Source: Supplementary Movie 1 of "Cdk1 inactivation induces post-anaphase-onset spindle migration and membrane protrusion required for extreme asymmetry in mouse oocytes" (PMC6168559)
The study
The authors film live mouse oocytes, isolated from 3–4-week-old B6CBAF1 females and freed of surrounding cells, to study how the spindle, chromosomes and cell membrane behave during the first meiotic division, and how these relate to the unequal size of the two products.

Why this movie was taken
It is part of the basic description of the system, used to establish timing in the authors' hands. It shows one oocyte in a single panel, with no inhibitor treatment mentioned. Red is H2B-RFP (chromosomes; the main text calls it H2B-mCherry); green is SiR-Tubulin, a microtubule dye (spindle). Fluorescence is a maximum projection of a confocal stack, merged with brightfield, which shows the oocyte outline. Frames are 30 min apart; the printed clock (hh:mm) runs from -01:30 to 11:00, with zero at germinal vesicle breakdown (GVBD), the marker of entry into meiosis I. No scale is given.

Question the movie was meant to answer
How do the microtubules, chromosomes and oocyte outline change over the hours around and after GVBD, when, and where in the cell?

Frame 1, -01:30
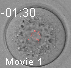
This is a fully grown mouse oocyte held in prophase of meiosis I, with its paired homologous chromosomes still inside a large nucleus, the germinal vesicle. From other work, high cAMP keeps Cdk1 inactive during this arrest. Once Cdk1 activates, the nuclear envelope breaks down and microtubules build a spindle without centrioles, organised by many small microtubule-organising centres. The spindle usually forms near the cell centre and an actin-dependent process moves it to the cortex, so that division yields a large egg and a tiny polar body that discards half the homologues. The movie can time these steps against GVBD and show where the spindle lies when the cell outline changes.

Ninety minutes before GVBD, the oocyte is still unpolarised: its outline is nearly circular, and its chromatin lies near the centre. H2B marks bright clumps in a broken ring, with one focus apart from it, rather than a compact chromosome mass. The ring probably reflects chromatin around the nucleolus, as is typical of oocytes competent to mature, with the outlying focus perhaps at the nuclear periphery, though the envelope itself is hard to trace. SiR-Tubulin shows no spindle; any interphase microtubules are too sparse or dim to register here.

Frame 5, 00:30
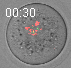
The oocyte has left prophase arrest and is starting to build its spindle among the released chromosomes. Before GVBD, H2B signal thickens around a smooth-rimmed round body, which supports the earlier reading of chromatin wrapped around the nucleolus. By time zero that rim is gone and the chromatin has drawn into coarse clumps, as expected if Cdk1 activity drives condensation, nucleolar disassembly and envelope breakdown together. Continued accumulation of the H2B reporter may add to the brightening.

Thirty minutes later the clumps have spread apart, and the first clear SiR-Tubulin foci sit among them. These are probably microtubule-organising centres, or small asters, now nucleating near chromosomes; in other work, chromatin-generated Ran-GTP promotes this. No bipolar spindle exists yet.

The chromatin shifted modestly off centre before GVBD, so this predates any spindle migration; nuclear drift or the oocyte rolling could explain it. The cell outline stays round, with no sign of cortical response.

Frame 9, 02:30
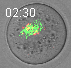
The oocyte has turned scattered microtubule nucleation into an elongated early spindle. SiR-Tubulin foci first multiply among the chromosomes, and by 01:30 they occupy the middle of a loose chromosome ring. This resembles the arrangement known from other work, where chromosomes sit around the outside of a growing microtubule ball, although a projection cannot place them in depth. Meanwhile the coarse H2B clumps resolve into smaller bodies, probably individual bivalents being condensed and pushed apart.

Growth is fastest late: the microtubule mass is still roundish at 02:00, but by 02:30 it is denser and clearly longer along one axis. Motors such as kinesin-5 probably slide antiparallel microtubules apart and sort organising centres toward two ends. Those ends are still broad and frayed, and the chromosomes remain scattered with some outliers, so neither focused poles nor a metaphase plate exists yet.

The spindle forms where the chromosomes were, slightly off centre, without clear migration. The outline remains round, so bipolar assembly is starting before any visible cortical change.

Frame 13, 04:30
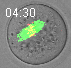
The oocyte has built a bipolar, barrel-shaped spindle and is gathering its chromosomes at the spindle's middle, an early form of congression. Microtubules gain most between 03:00 and 04:00, when the frayed SiR-Tubulin network fills in and lengthens to more than half the cell's width. Growth then stalls: length and area at 04:30 are the same within a few percent, so microtubule assembly may already be nearing balance with loss. The ends stay broad, as is typical of poles made from many organising centres rather than centrioles.

The H2B-marked bivalents lose their far outliers and form a ragged band across the spindle by 04:30, some still at its outer edge. The band's spread along the spindle falls by about a fifth in the last half hour, once the barrel has filled in. Kinetochore motors and chromosome-arm forces probably bring them there; in other mouse oocyte work, bipolarity comes first and stable kinetochore attachment second (PMC12214816). This is prometaphase; the plate is not yet tight.

The spindle lies slightly off centre, one pole nearer the cortex, but it has not clearly migrated. The outline remains round, so bipolarity and congression precede any visible cortical change.

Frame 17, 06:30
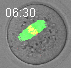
The oocyte is spending these two hours aligning its chromosomes on a spindle that has largely stopped growing. SiR-Tubulin keeps the same broad-ended barrel, whose length varies around half the cell's width without a lasting trend, so microtubule assembly and loss are probably near balance.

The H2B-marked bivalents do not close up steadily. At 05:30 the band is still loose, with one body displaced toward the pole nearer the cell centre, and its spread along the spindle is no smaller than at 04:30. By 06:00 that spread has dropped by about a quarter, which is most of the tightening; in the following half hour the band narrows only slightly more but fills in, becoming a denser bar across the spindle with a small piece at its edge. In other mouse oocyte work, early kinetochore attachments are often unstable and must be corrected before homologues face opposite poles. The displaced body fits such correction, though 30-minute sampling cannot follow one bivalent. This is late prometaphase approaching metaphase I, with no homologue separation.

The spindle has not moved closer to the cortex, and the outline stays round: alignment is proceeding before clear migration.

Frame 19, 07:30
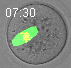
The oocyte has begun moving its spindle to the cortex, the step that sets up an unequal division. The spindle travels nearly along its own long axis, led by the pole that was already nearer the surface. It covers about 15% of the cell's diameter in similar steps over the two half hours, cutting the gap ahead of that pole to roughly a third. Its length barely changes, so this is mainly translocation rather than elongation. In other mouse oocyte work, formin-2-nucleated actin and myosin drive this movement, with Arp2/3-driven streaming adding a push; actin is not labelled here. Rolling of an off-centre spindle into view could contribute.

The spindle's ends look smoother, perhaps as microtubule-organising centres consolidate. The H2B-marked bivalents stay near mid-spindle, but at 07:30 the band is looser, with small bodies on both sides. Tilt or bivalents under tension could explain this; there are not yet two separate sets. The outline remains round, so migration precedes visible membrane protrusion.

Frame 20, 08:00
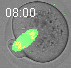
The oocyte has entered anaphase I and begun forming its polar body. The single H2B band at mid-spindle has split into two sets, one near each pole, just under 30% of the cell's diameter apart. In other work, APC/C activation destroys securin and cyclin B1; separase then cuts arm cohesin, releasing homologues while protected centromeric cohesin keeps sisters paired. The spindle is only about 5% longer than half an hour ago, far less than the sets have separated, so most of the separation is probably anaphase A-like movement toward the poles. Tilt could hide elongation, which is plainer in other oocytes of the same study filmed every five minutes.

The cortex has bulged around the outer spindle pole. The outer chromosome set sits at the mouth of the bulge, only partly inside it, while the other set remains in the main cell body. Indentations flank the spindle, which still spans the neck: cytokinesis is under way but unfinished. Actomyosin probably drives the protrusion and narrowing, with falling Cdk1 activity linking them to anaphase.

The spindle sits further outward relative to the main body, partly because the body has pulled back around it. Protrusion and separation share one interval here, so their order is unresolved.

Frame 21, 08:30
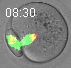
The oocyte has brought cytokinesis close to completion, with each homologue set now in its own compartment; the outer set, at the mouth of the bulge half an hour ago, is now well inside it. The furrow has cut in from both sides and squeezed the SiR-Tubulin-marked spindle to a waist about a third of its former width. An actomyosin ring probably does this, guided by midzone microtubules through centralspindlin and RhoA, as in other cells. Microtubules still cross the neck, so a midbody may be forming, and abscission is not shown.

The H2B sets have moved further apart, from just under 30% to about 36% of the cell's diameter in a straight line, and to about 41% if followed along the bent spindle. The oocyte's set is compact and reaches just beyond the tubulin signal, suggesting it has arrived at the pole and polar microtubules are being lost; the polar body's set is broader.

The bulge has become a small, flattened polar body, and the spindle bends sharply at the neck. Uneven furrowing, or the zona pressing the polar body sideways, could explain this.

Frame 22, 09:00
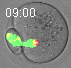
The oocyte has largely finished separating its homologue sets and is now remodelling the spindle that still links the two cells. Measured along the spindle, the H2B sets stay about 41–42% of the cell's diameter apart, so the fast phase of anaphase is over; the straight-line distance still grows, from about 36% to 39%, because the bend opens. The SiR-Tubulin bridge at the neck narrows little, but the oocyte's half-spindle thins beside it, leaving a longer waist. Midzone microtubules are probably being bundled toward a midbody; abscission is not shown.

The oocyte's half-spindle swings by about 25 degrees about the neck and the polar body's half by less, together roughly halving the earlier bend. Cytoplasmic flow or relaxation of the rounder polar body could turn them, as could slight rolling of the cell. More of the oocyte's compact chromosome set now lies beyond the tubulin signal, about half of it, supporting loss of polar microtubules. In the polar body, the chromosomes break up into an outer clump and a loose band, perhaps as their attachments weaken.

Neither set shows a separate second spindle yet. In other work, mouse oocytes rapidly reactivate Cdk1 and enter meiosis II without an interphase (PMC4418673).

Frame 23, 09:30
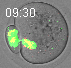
The oocyte is now dismantling its anaphase spindle and probably starting to assemble the meiosis II spindle, with no visible interphase between. The thick SiR-Tubulin link at the neck has collapsed to a thread about a third as wide, as expected when the furrow compacts midzone microtubules into a midbody. The thread still spans the neck, so abscission is not shown.

The oocyte's H2B set, a compact cap at the inner end at 09:00, has moved back toward the neck by about 12% of the cell's diameter and spread into a ragged band running through an elongated microtubule mass there. The distance between the two H2B sets drops from about 39% to 30% of the diameter, whereas the microtubule mass keeps nearly the same length, area and inner reach. The chromosomes have therefore probably been drawn or carried back into surviving microtubules, which now extend past them on both sides, rather than being overgrown by a larger array. Recovering Cdk1 activity and Ran-GTP could be reorganising those microtubules around chromatin, with local turnover and growth not excluded; the mass has also turned about the neck, and tilt may exaggerate the spread. Clear poles and a tight plate are absent.

The polar body's microtubules also rearrange along its long axis, with chromosomes in an outer arc and a central clump, so it retains some capacity to organise microtubules.

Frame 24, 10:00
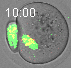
The oocyte is building a meiosis II spindle from the microtubules around its chromosomes, while its microtubule link to the polar body disappears. The SiR-Tubulin mass beside the former neck now grows, becoming about a fifth longer and somewhat broader. H2B-marked chromosomes, which ran largely along it at 09:30, now form a ragged band across its middle, with stragglers toward the polar body and a chromosome-free inner end. This strengthens the case for early meiosis II congression, probably as sister kinetochores capture microtubules from opposite sides, although rotation could contribute to the changed view. The spindle lies obliquely near the cortex, without a tight plate.

The midbody thread is no longer visible, and a continuous dark boundary separates the two cells. Midzone microtubules have probably disassembled or been severed, but a thin membrane bridge could persist, so abscission remains unproven.

The polar body flattens against the oocyte. Its microtubules fill most of its length, but its chromosomes break into scattered clumps toward one end, suggesting assembly without effective alignment.

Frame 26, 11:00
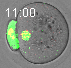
The oocyte is completing a bipolar meiosis II spindle and gathering its chromosomes at the middle. By 10:30 the H2B stragglers have joined a broad central band, whose spread along the spindle falls by about a third, with SiR-Tubulin extending to both ends and one pole close to the cortex beside the polar body. The spindle already looks about a fifth shorter at 10:30, and by 11:00 it looks round, about half its 10:00 length, with chromosomes spread across its face and rim. It has probably swung toward the optical axis, so that a projection shows the plate nearly end-on; real shortening or collapse is less likely but not excluded. In other work, the metaphase II spindle is held close and parallel to the cortex (PMC8448345), an orientation compatible with an end-on view here. The oocyte's outline stays steady. From other work, Emi2 restrains APC/C to hold metaphase II until fertilisation, but the movie ends too early to show arrest.

The polar body's microtubules lengthen until they nearly fill it. Its chromosomes form a more continuous group, a little nearer mid-length, but their spread hardly changes and still runs along the long axis rather than forming a transverse plate, so alignment there remains poor.

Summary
The oocyte divides unequally by building an acentriolar spindle around its chromosomes, then carrying that spindle to the cortex before division. At -01:30, chromatin lies near the centre with no visible spindle. By 00:30, after GVBD, SiR-Tubulin foci appear among condensed chromosomes. They merge into an elongated mass by 02:30 and a broad-ended barrel by 04:30, with the H2B-marked bivalents forming a loose band at its middle. Alignment continues to 06:30, tightening mainly between 05:30 and 06:00, while the spindle stays slightly off centre. It moves along its long axis toward the cortex between 06:30 and 07:30, by about 16% of the cell's diameter. By 08:00 the homologues have separated and the membrane bulges around the outer pole, with the outer set at the mouth of the bulge. The furrow pinches the spindle by 08:30, leaves a thread at 09:30, and no microtubule link is visible at 10:00. Meanwhile the oocyte's chromosomes move back into the microtubules beside the neck by 09:30; that mass grows by 10:00 and forms a probable meiosis II spindle by 10:30–11:00. Actin, Cdk1, APC/C and separase probably drive these steps, as known from other work, but were not imaged.

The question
The movie answers clearly for the order and place of the main events in this oocyte, and partly for their exact timing. Microtubules appear among the chromosomes by 00:30 and form a bipolar spindle near the cell centre by 04:30, while the outline stays round. Migration (06:30–07:30) precedes visible protrusion. At 08:00, chromosome separation and a bulge at the outer pole appear together, so 30-minute sampling cannot order them. In the same study's five-minute films of other oocytes, separation starts at or shortly before the bulge, and in one control a metaphase spindle sits near the cortex for hours without a polar-body bulge, so arrival at the cortex alone does not seem enough. The 08:30–10:00 frames show the furrow narrowing and the microtubule link disappearing, but not abscission itself. Projection hides depth and tilt, and one cell gives no measure of variation.

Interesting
First, about half of the oocyte's chromosome signal sticks out beyond the microtubules at 09:00, but by 09:30 the set has moved back about 12% of the cell's diameter into a microtubule mass of unchanged size. Chromosomes may be drawn back into surviving half-spindle microtubules before the meiosis II array grows. I am moderately confident in the movement and less so in its cause; tilt could contribute. Faster 3D imaging with kinetochore and Cdk1 reporters, or brief Cdk1 inhibition at 09:00, would test it.

Second, the polar body's microtubules nearly fill it by 11:00, while its chromosomes stay spread along its long axis. It may retain spindle-assembly capacity but not effective alignment. The microtubule signal is clear, but its organisation is uncertain, and concentrated dye could exaggerate it. Pole and kinetochore markers, plus a second tubulin reporter, would help.

Third, the meiosis II spindle shortens in projection from 10:00 to 10:30 and looks round at 11:00, at half its 10:00 length. Cortical forces may reorient it, as I think more likely than shortening; confidence is low to moderate, because its projected area also halves, as either would predict. Measuring its 3D length and axis, with and without acute actin disruption after polar-body formation, would separate these explanations.

